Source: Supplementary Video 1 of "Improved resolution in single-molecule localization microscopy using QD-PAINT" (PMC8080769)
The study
The authors coat quantum dots (QDs emitting at 585 nm) with one DNA strand each, plus PEG and casein, and use them as probes for single-molecule fluorescence imaging of the receptor EGFR in COS7 cells.

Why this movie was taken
It is part of testing what the QD probes attach to. A live COS7 cell expresses SNAP-tagged EGFR, whose tag was labelled with a benzylguanine-linked DNA docking strand. The QDs carry the complementary imager strand (probably the 20-nucleotide pairing; not stated for this movie). The cell sits on fibronectin-coated glass and is imaged by TIRF microscopy with a 561-nm laser, which lights up only a thin layer near the glass. Single greyscale panel; white spots are QD fluorescence. No cell outline or other marker is shown. 100 frames; the frame interval is not given and no clock is printed. A scale bar is drawn, but its length is not stated for this movie.

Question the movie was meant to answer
How do the QD spots behave over time on a live cell, and what does this suggest about what they are bound to?

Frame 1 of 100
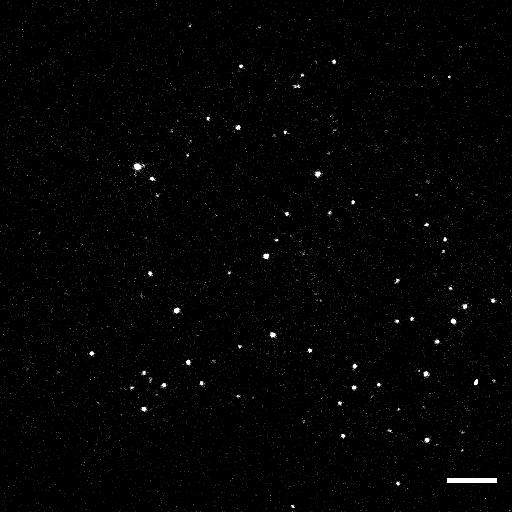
The system is the ventral plasma membrane of a living COS7 cell carrying SNAP-tagged EGFR, a receptor tyrosine kinase that crosses the membrane once. In other work EGFR switches within seconds between free, confined and immobile states, the immobile one often in clathrin-coated pits (PMC4648588), and active receptors are internalized. Here each labelled tag carries a DNA docking strand, which presumably faces outward because a QD cannot cross the membrane. A QD's single imager strand can hybridize to it, so the QD should report the path of one receptor.

The experiment asks whether the QDs move as membrane proteins do. QDs on free receptors should wander continuously, while QDs on trapped receptors or stuck to the fibronectin-coated glass should stay put, and free QDs should blur or leave the evanescent field quickly.

At this moment roughly sixty to eighty QDs sit near the glass as separate, mostly compact spots, sparse enough to follow individually. They probably mark only a small fraction of the receptors. Their uneven scatter may partly follow the cell's footprint, but no outline confirms it. Brightness varies widely, which could reflect blinking, height above the glass or several QDs together, so it does not count receptors. One frame cannot show mobility, so what they are bound to remains open.

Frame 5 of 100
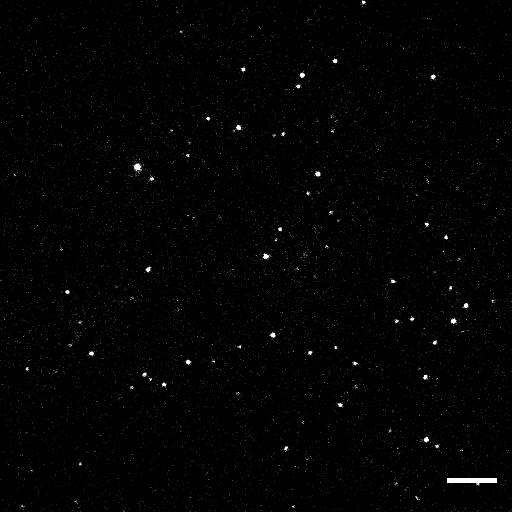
The QDs already split into mobile and nearly immobile populations. Many of the brightest hold position throughout, so they are held by something, either adsorbed to the fibronectin-coated glass or bound to receptors that are themselves trapped. Close to four in ten of the brighter probes that can be followed, about twenty, instead shift by small steps while staying compact, as expected for receptors diffusing in a crowded membrane. Five frames are too few to carry most of them far, so the motion is easy to miss by eye. One central QD seems to jump between the last two frames, but one QD going dark as another lights up would look the same.

Turnover is also plain. Several bright QDs vanish after frame 1, and others appear and persist for several frames. One disappears and returns at the same site, which favours blinking over detachment there. Elsewhere, arrival from solution or movement through the evanescent layer remains possible. Unbinding is less likely if the duplex is 20 nucleotides, which should be stable.

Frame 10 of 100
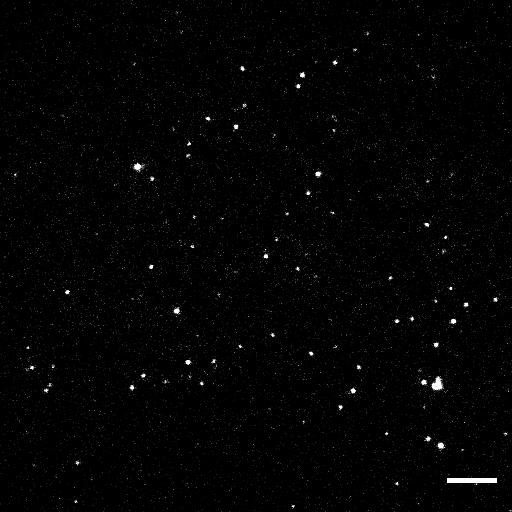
Around twenty of some fifty brighter QDs move by small, irregular steps, which suggests they ride something mobile, plausibly receptors in the membrane. Nine shift by a tenth of the scale bar or slightly less, in different directions. One bright QD creeps mostly one way over about a tenth of the bar, and a neighbour steps aside and then settles. Many others hold still, so stage drift cannot explain this. The steps look like a random walk, although so few cannot exclude a confined receptor, one coupled to moving cortex, or one in a vesicle near the membrane.

Another QD dims, disappears and returns slightly displaced, consistent with blinking while its carrier kept moving, though replacement by a second QD is possible. A bright QD arrives and then stays put, as would a newly captured probe, a glass-adsorbed one or one leaving a dark state.

In the last frame a much brighter, irregular object appears abruptly. It is probably a QD aggregate or QD-loaded vesicle entering the evanescent field, not one receptor.

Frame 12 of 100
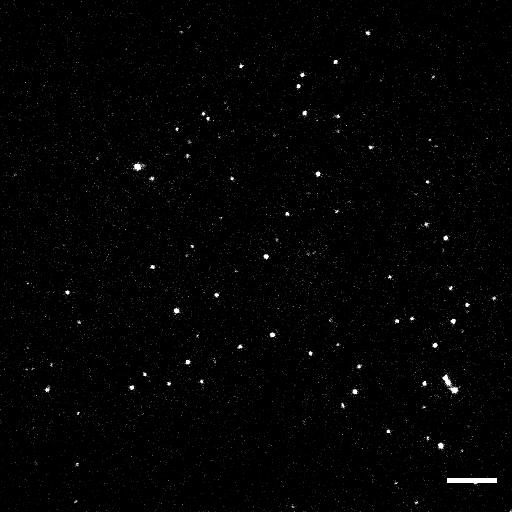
The bright object that arrived in frame 10 stays near the glass but is not firmly fixed. It shrinks to an ordinary-looking spot about a fifth of a scale bar away, then brightens again as an elongated streak ending in a compact spot. The likeliest reading is a loosely held QD cluster that bobs in the evanescent field and shifts during an exposure. Two linked clusters, or a QD-carrying vesicle, would look similar, so it says little about single receptors.

Among ordinary probes, one QD right of centre takes two small steps, totalling roughly a tenth of a scale bar, while most neighbours hold still, as a slowly diffusing receptor might. Another dims and recovers almost in place, probably blinking. Several brighten without moving, which reflects emission or height rather than new binding. Two bright QDs vanish, and another that appeared in frame 11 stays put, so probe turnover and blinking still cannot be separated.

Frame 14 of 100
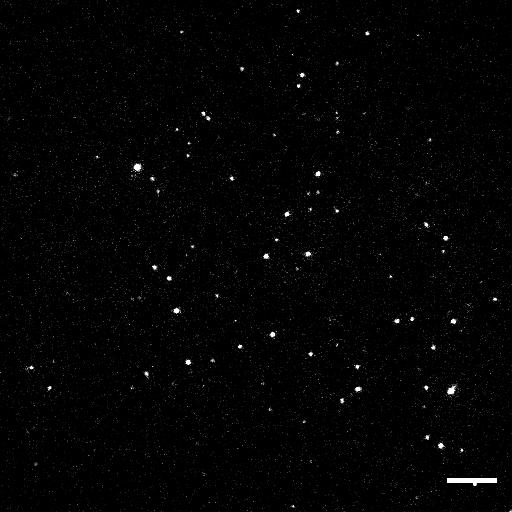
Single probes keep exchanging between a held state and something looser. A bright QD near the rotating cluster blurs into a haze after frame 13, and another, upper right of centre, passes through haze and then disappears. Haze like this probably means fast motion during the exposure or greater height in the evanescent field, so these may be releases, though weak emission could mimic them. Right of centre, a compact spot emerges within haze and brightens in place. That patch already glows faintly and diffusely before the spot appears, probably from the cell itself, so this looks like a QD lighting up or being captured over a standing glow rather than haze condensing into a probe.

Several QDs in the lower right make small successive steps, each totalling about a tenth of a scale bar. One rises while a neighbour descends, so stage drift is excluded and slow receptor motion stays plausible. Three QDs dim or vanish, then recover almost in place, favouring blinking.

The bright object appears as two adjacent parts, then one compact mass, which strengthens the two-linked-cluster reading of the frame 12 streak. Several of the brightest QDs remain anchored.

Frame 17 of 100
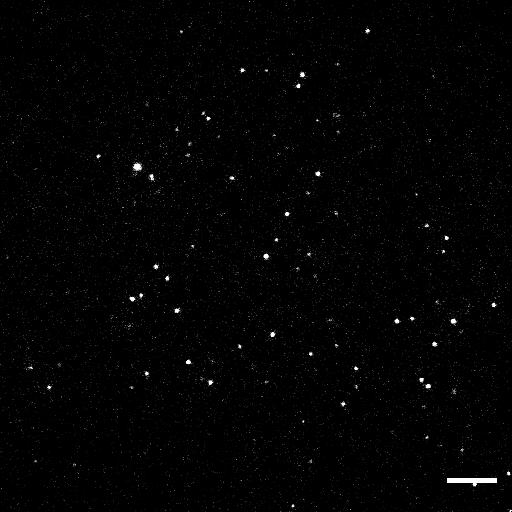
The bright QD cluster has probably come free. It jumps about 0.4 of a scale bar, stretches into a streak in frame 15, and is gone by the next frame, with only faint haze at its old site in frame 17. This suggests movement during exposure and loss from the evanescent field, although a departing vesicle is also possible.

Single probes behave differently. One QD near the right edge creeps in one direction, about a tenth of a scale bar in total, while another below it shifts slightly the opposite way and brighter neighbours stay fixed. Mobile neighbours elsewhere also head in unrelated directions, so receptors diffusing independently in a crowded membrane fit better than a shared flow of the cortex.

A compact QD lights up beside a steady one where only haze was seen before, so capture is plausible. A faint left-hand pair brightens almost in place, and a central QD dims without moving, which point instead to emission or height changes. Attachment to EGFR specifically remains unproven.

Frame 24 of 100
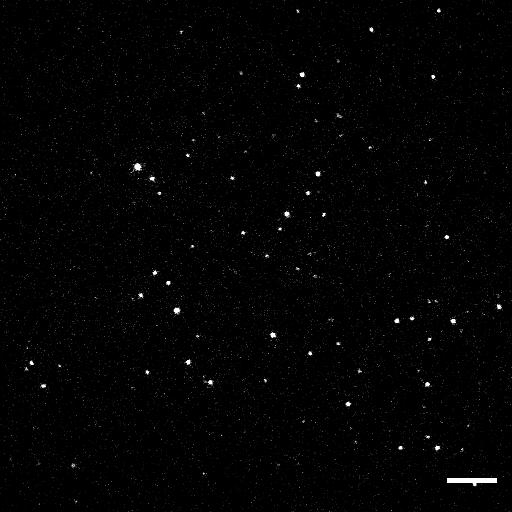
Receptor-like motion is widespread and looks independent from probe to probe. Nearly half of the brighter QDs now move, and fourteen cover a tenth of a scale bar or a little less in various directions. Two neighbouring QDs on the left do creep the same way by roughly a tenth of the bar while a bright QD beside them stays fixed, so stage drift is excluded. Their separate steps agree only weakly, however, and neighbouring movers in general show no common direction. Two random walks that happen to agree are therefore the simplest reading, and a shared moving patch of cortex is not needed. The QD near the right edge keeps moving but turns onto a new heading, as a random walk would.

Blinking is clearer too. A bright central QD goes dark in frames 18–19, returns in place by 20 and dims again in 22, which binding and release would hardly reproduce. In a left-hand pair, one QD fades as its partner returns; this mimics a jump, but both sites were occupied before.

Two central sites a third of a scale bar apart brighten and dim in turn around frames 23–24. This too could pass for a hop, but both are lit in frame 23, so they are two probes. New QDs in the lower right stay put once they appear, as captured or glass-adsorbed probes would.

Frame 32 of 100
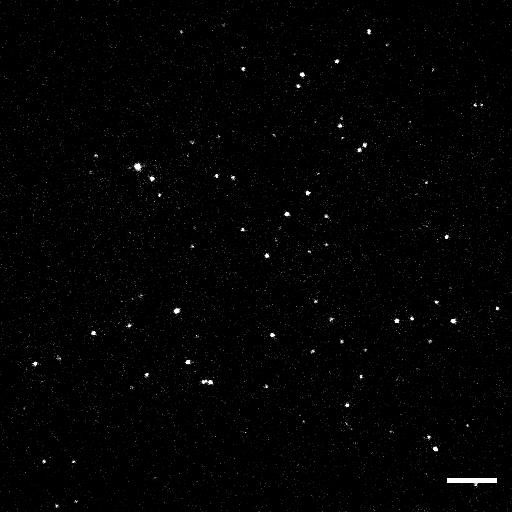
Anchored QDs are clearly blinking. A bright QD left of centre goes dark in frame 28 and is back at the same point one frame later. Another near the centre dims for several frames and recovers in place. Brief gaps like these need no unbinding.

The mobile population, still nearly half of the brighter probes, keeps wandering. Below centre, two QDs creep the same way by about a tenth of a scale bar while bright neighbours hold still, and one at the far left covers 0.16 of the bar in the opposite sense. Another central QD keeps its position until about frame 29, then edges away. This fits receptors diffusing in a crowded membrane and sometimes held. Without the frame interval, a diffusion coefficient cannot be given.

Two neighbouring QDs left of centre, both mobile earlier, vanish one after the other, in frames 26 and 27, and are not clearly seen again. Because they go in different frames, separate dark states or losses are simpler than one patch of membrane lifting or being internalized. Elsewhere, a QD lights up beside a fixed one, and a pair appears upper right of centre; both persist with little movement, as captured or glass-adsorbed probes, or ones leaving dark states, would.

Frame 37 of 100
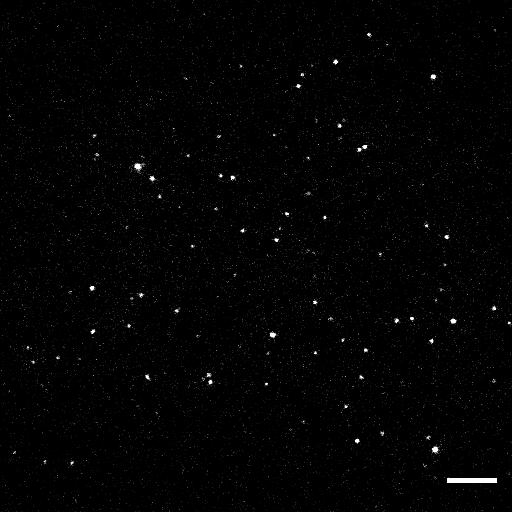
Slow motion continues in almost half of the brighter probes, as expected for receptors in a crowded membrane. A lower-right QD barely moves until about frame 33, then travels nearly a fifth of a scale bar in one direction by 37, as a receptor leaving a trap might. One left of centre edges toward a fixed neighbour by about a tenth. Neighbouring movers share no common direction, so cortical flow is not needed, and random steps can look directed over so few frames. In a close pair below and left of centre, one QD stays fixed while its partner shifts from beside it to above it. The partner's carrier therefore seems mobile on its own, unless a third QD replaced it.

A bright central QD holds still through frame 35, is absent in 36, and a compact QD lights up about a third of a scale bar away in 37. Release and a hop are possible, but faint signal already lay at that second site in frame 32, so replacement is at least as likely.

Another QD, upper right of centre, disappears and returns in place, again favouring blinking. Two newcomers stay put after frame 33, consistent with capture, glass adsorption or recovery from darkness. Binding to EGFR specifically remains unproven.

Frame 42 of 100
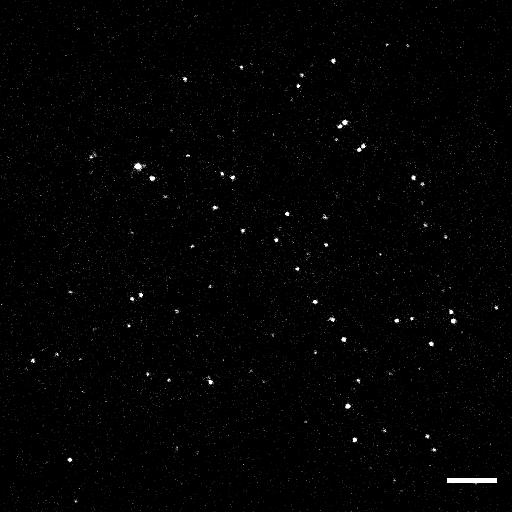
Turnover is conspicuous here, but travel has not declined: over four in ten of the brighter probes still move, as before. Much of the turnover looks like blinking of held QDs. The bright QD below centre, steady since at least frame 37, drops almost to nothing in frame 42 with a faint trace left at its site, as a dimming probe would. One of a right-hand pair fades after frame 37 and is back in place by 41. Three QDs around the upper centre all disappear between frames 40 and 41. They lie more than a scale bar apart at the extremes, with steady QDs between, so independent dark states are simpler than a patch of membrane lifting.

Two QDs, one at the centre and one beside a fixed right-hand probe, become visible around frame 40 and stay put, consistent with capture, glass adsorption or recovery from darkness.

Among the movers, a dim left-hand QD edges away from fixed neighbours by about a tenth of a scale bar, mostly after frame 40, as a loosened receptor might. The QD left of centre that was approaching its neighbour has nearly stopped, which weakens the case for steady cortical drift there and favours random motion or brief confinement.

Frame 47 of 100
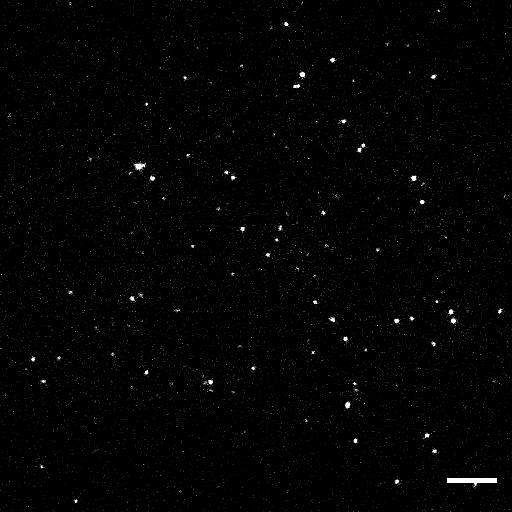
Held QDs keep blinking, and this explains one apparent jump. A central QD darkens in frame 44 as another lights up about 0.6 of a scale bar away, but the original returns in place in 45 while the newcomer persists, so these are two probes rather than one hopping receptor. In a close pair upper right of centre, one QD drops to about a third of its brightness in frame 44 and recovers at the same spot in 45, while its partner is lost. A blink in one and darkness or detachment in the other would explain this more simply than unbinding and recapture.

Motion continues in nearly four in ten of the brighter probes. The QD left of centre that had nearly stopped moves closer to its fixed neighbour by about a tenth of a scale bar, mostly in the last frame, as a transiently confined receptor might. Another central QD creeps a similar distance.

Three QDs toward the top and right become bright around frames 43–44 and stay put. Capture, glass adsorption and recovery from darkness remain unresolved for them.

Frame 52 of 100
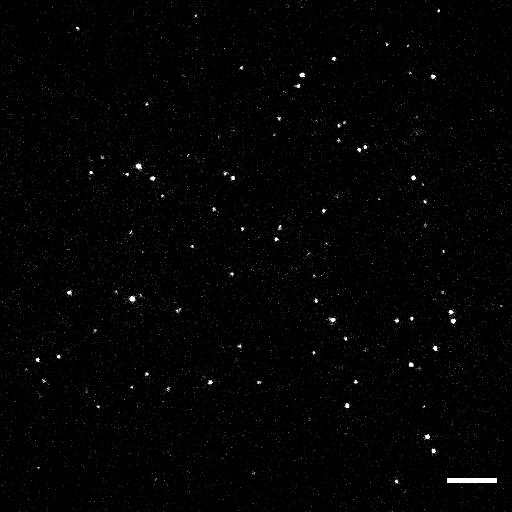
Slow motion continues in a minority of probes, consistent with receptors held loosely in a crowded membrane. A QD near the left edge creeps toward a nearly stationary neighbour, and one toward the right moves away from a fixed bright pair, mostly by frame 49. Each covers about a tenth of the scale bar, in different directions, so stage drift cannot explain both.

A larger apparent hop is probably replacement. Below centre, one QD fades as another brightens about 0.3 of a scale bar away, but both sites are occupied in frame 48.

Several residence times are now visible. A lower-right QD vanishes after frame 47 and does not return. Another, faint in frame 50, brightens and stays put, as a captured probe or one leaving a dark state would. A bright QD near the right edge lasts only frame 50, probably a brief visitor from solution or a blink. A left-hand QD brightens in place, which reflects emission or height rather than new binding.

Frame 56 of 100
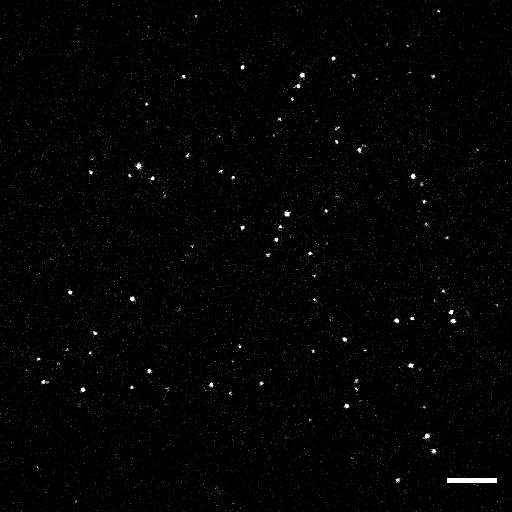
Short visits to the glass-adjacent membrane now stand beside long residence. Near the centre, two QDs light up around frames 53–54, brighten by 55 and hold still. At least one lies where a bright QD sat before it went dark some frames earlier, so recovery from a dark state is likelier there than a new capture. By contrast, a QD below centre is bright only in frame 55, having been dim in 54, and has nearly gone by 56. A very bright object low in the field is compact only in frame 55 and leaves faint haze in 56, so it is probably a loosely held QD cluster that has lifted or is moving fast.

Blinking remains plain: a bright lower-right QD fades, disappears in frame 55 and is back in place in 56.

Individual motion is slow and intermittent. A QD left of centre moves about a tenth of a scale bar away from a fixed neighbour, mostly by frame 54, then stops, while one lower down creeps a similar distance in another direction. Transiently confined receptors would behave this way, although nothing here identifies EGFR itself. Beside a steady bright QD on the left, a probe stays bright through frames 53–55, then vanishes; detachment or darkness could explain it.

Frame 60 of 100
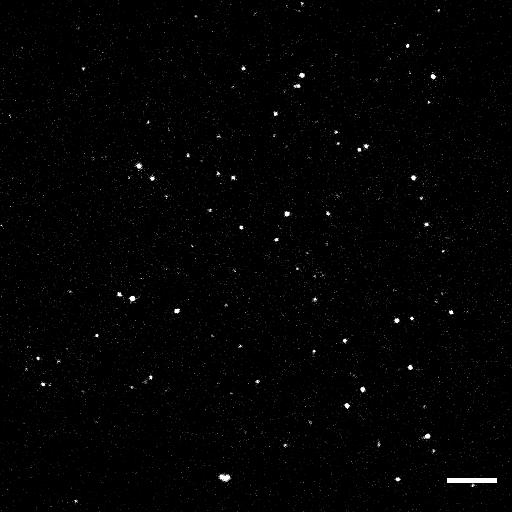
Single probes still move in slow, short steps while their neighbours stay anchored, as receptors held loosely in a crowded membrane might. A QD above centre creeps one way by a little over a tenth of a scale bar, and one at lower left covers a similar distance in another direction, so stage drift cannot account for both. In a dim lower-right pair, one QD is lost while a bright one lights up about a tenth of a scale bar from the other by frame 60. That could be one carrier shifting and brightening, or replacement.

Blinking remains common: a QD at upper right goes dark in frames 58–59 and returns in place. In a bright right-hand pair, one partner vanishes in frame 57 and stays absent, so detachment or a longer dark state is possible. Beside a fixed left-hand QD, a newcomer appears in frame 57 and stays put, consistent with capture or glass adsorption.

The very bright object low in the field is back in frame 57 within about a tenth of a scale bar of where it was in frame 55, so the earlier visit was probably the same loosely held QD cluster rather than a passing one. It then shifts by about a quarter of a scale bar and fluctuates strongly.

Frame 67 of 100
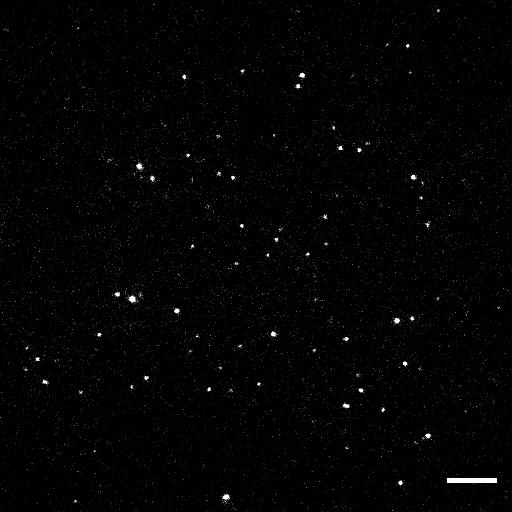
Single probes keep moving in short steps that then stall, as receptors trapped and released in a crowded membrane might. One lower-right QD creeps just over a tenth of a scale bar, mostly by frame 65, then nearly stops while bright neighbours hold position. Upper right of centre, another shifts a similar distance between frames 61 and 62, brightens and stays, although replacement could look the same.

Larger apparent hops are again separate probes. A bright central QD disappears after frame 65 as another brightens a third of a scale bar away, but both sites were occupied in 63 and 65. A bright lower-right QD goes dark in frame 62 and returns in place by 63, a clear blink. Two QDs near the upper and right edges fade and are gone by 67, through darkness or detachment.

The low, very bright object moves a further 0.4 of a scale bar with strong fluctuations yet stays near the glass, supporting a loosely held cluster.

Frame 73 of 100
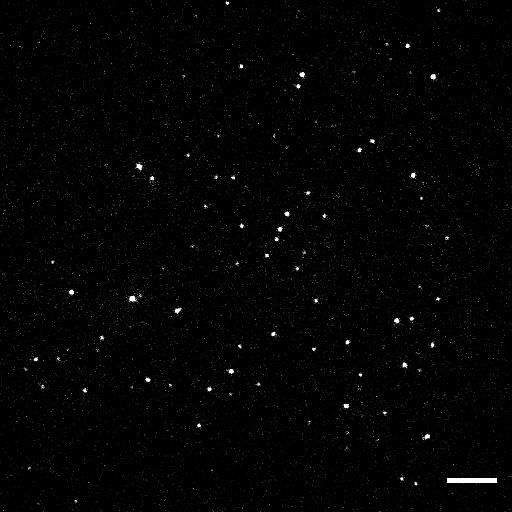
Held QDs continue to switch between bright and dark while almost half of the brighter probes wander slowly along the membrane. An upper-right probe lights up in frame 68, is absent in 69–71 and returns at the same site by 72, most simply a blink. On the left, one QD fades over frames 68–70 as another brightens almost a scale bar away. Both are visible in 68–69, so these are separate probes, not one receptor hopping.

In a trio upper right of centre, a dim QD moves about a tenth of a scale bar and brightens while its neighbour stays fixed. The third vanishes by frame 72. Slow receptor motion fits the first; darkness or detachment could explain the last. Another ten or so carriers across the field each shift by a similar amount, in unrelated directions.

Newcomers below centre and toward the right appear around frame 70 and stay nearly in place, consistent with capture, glass adsorption or recovery from darkness.

The low, bright object is lost after frame 67, as expected if a loosely held cluster left the evanescent field; an ordinary QD visible nearby only in 69–70 cannot be linked to it.

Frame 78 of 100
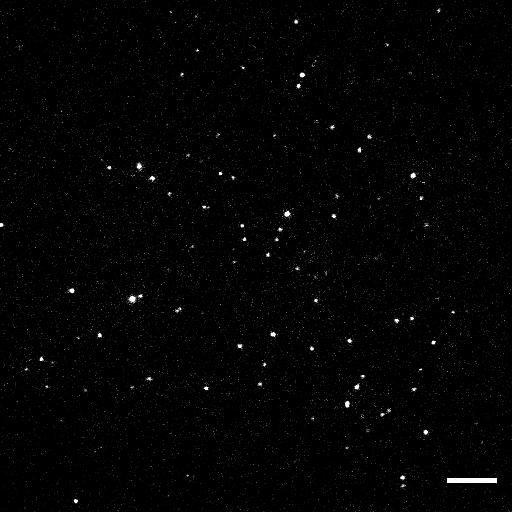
Mobile carriers and anchored probes continue side by side, with nearly four in ten of the brighter QDs moving, as expected if some receptors diffuse while others are held. A QD in a pair left of centre, another upper right of centre and one at the far left each creep about a tenth of a scale bar in different directions, while the first two have partners that stay put. A QD right of centre shifts nearly a fifth of a scale bar over the interval. It drifts slowly through frame 76, quickens in 76–77 with one dim frame, and is bright again by 78. The path is continuous, so one carrier moving at an uneven pace fits better than replacement.

In the central row, one QD vanishes in frames 74–75 and recovers in place, a clear blink. Two upper-right QDs, both dim around frames 74–75, look brighter in 76; by 78 one is gone and the other only faint. Shared membrane height could couple them, but chance blinking is also possible.

In the lower right, persistent haze sharpens into a compact, stationary QD in frame 77, consistent with capture or stronger emission. EGFR binding remains unproven.

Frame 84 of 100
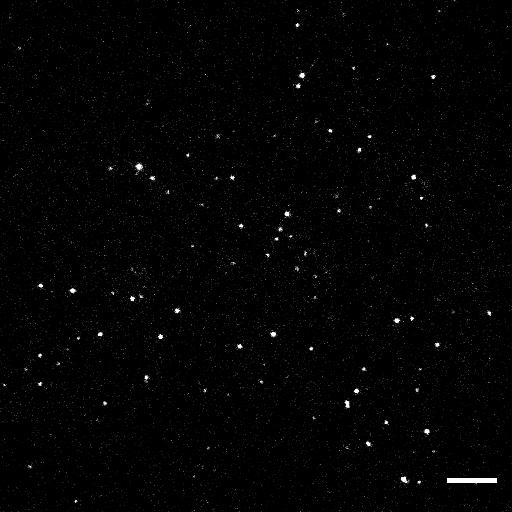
Receptor-like carriers can be followed clearly in the lower right. One QD, only dimly present at that spot around frame 77 and not seen in 78–79, is bright from frame 80 and moves about 0.15 of a scale bar one way by 84. Glass adsorption cannot explain a probe that moves like this; a mobile receptor whose QD left a dark or weakly emitting state fits best, though a fresh capture is not excluded. A neighbour creeps nearly 0.2 of a scale bar over the interval, dimming in 81 without being lost. Nearby, two QDs edge in opposite directions beside a fixed third, so these carriers move individually.

The brightest central QD fades in frame 80, is essentially lost in 81 and returns in place by 82, a clear blink. The very bright left-hand spot drops sharply in frame 84 without moving, as a multi-QD spot losing some of its emission would.

Newcomers at upper right and left hold nearly still, so capture, adsorption and recovery from darkness remain open for them.

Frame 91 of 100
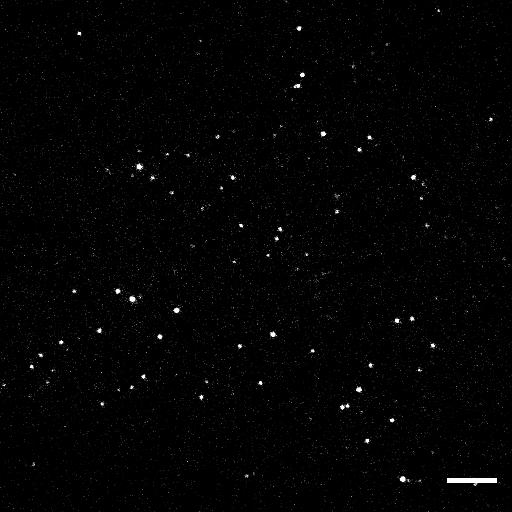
Several lower-right carriers keep creeping while a bright pair above them stays fixed, as expected for receptors moving slowly in a crowded membrane. Two drift the same way by 0.1–0.15 of a scale bar, a third goes the opposite way, and one of two touching QDs shifts beside its nearly still partner. The bright QD below them that moved so clearly up to frame 84 now stays within about a tenth of the bar, as a receptor that has met a trap or obstacle might. A dim QD in the lower centre covers about 0.15 of a scale bar in one direction and stays visible, so replacement is unlikely there. Mobile neighbours share no common direction overall, so random steps fit better than cortex-coupled drift.

Capture can be brief. On the left, haze sharpens into a compact, stationary QD for frames 85–86, which is gone by 87; this could be weak adsorption, transient binding or blinking. Nearby, newcomers persist from about frame 86.

The brightest central QD fades in frame 90 and is absent in 91, and a bright lower-right one, already dark once in 87, is also lost. Another longer blink or detachment could explain either. A very bright object at the upper edge lasts only frame 90, probably a passing cluster.

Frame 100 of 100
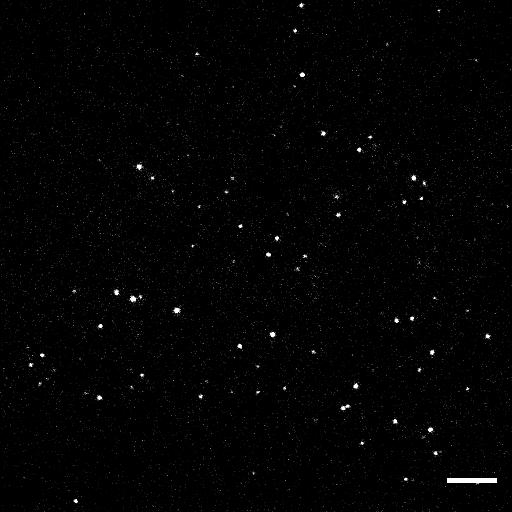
Slow, individual motion persists to the end, in nearly half of the brighter probes, as expected for receptors diffusing in a crowded membrane. Lower-right, one QD moves away from a fixed bright pair by about 0.13 of a scale bar, mostly after frame 95. QDs below centre and at lower left each cover nearly a fifth. Another in the lower right creeps about 0.13, then is missing in frame 100, while one at the upper centre edges aside by a tenth.

A bright central QD, absent in frame 91, is back in place by 92 and nearly lost again in 100. The bright lower-right QD lost around 90 also returns at its site in 92, and an upper-right site that has blinked before is lit only in 92–93. Dark states explain all three more simply than detachment and rebinding. A left-hand QD fades by frame 97 and stays lost, through darkness or detachment. A newcomer in the lower right holds still from frame 93.

Overall, compact probes that wander independently favour attachment to slow membrane components, plausibly EGFR. The motionless ones could be trapped receptors or glass-adsorbed QDs; specificity needs a control lacking the docking strand.

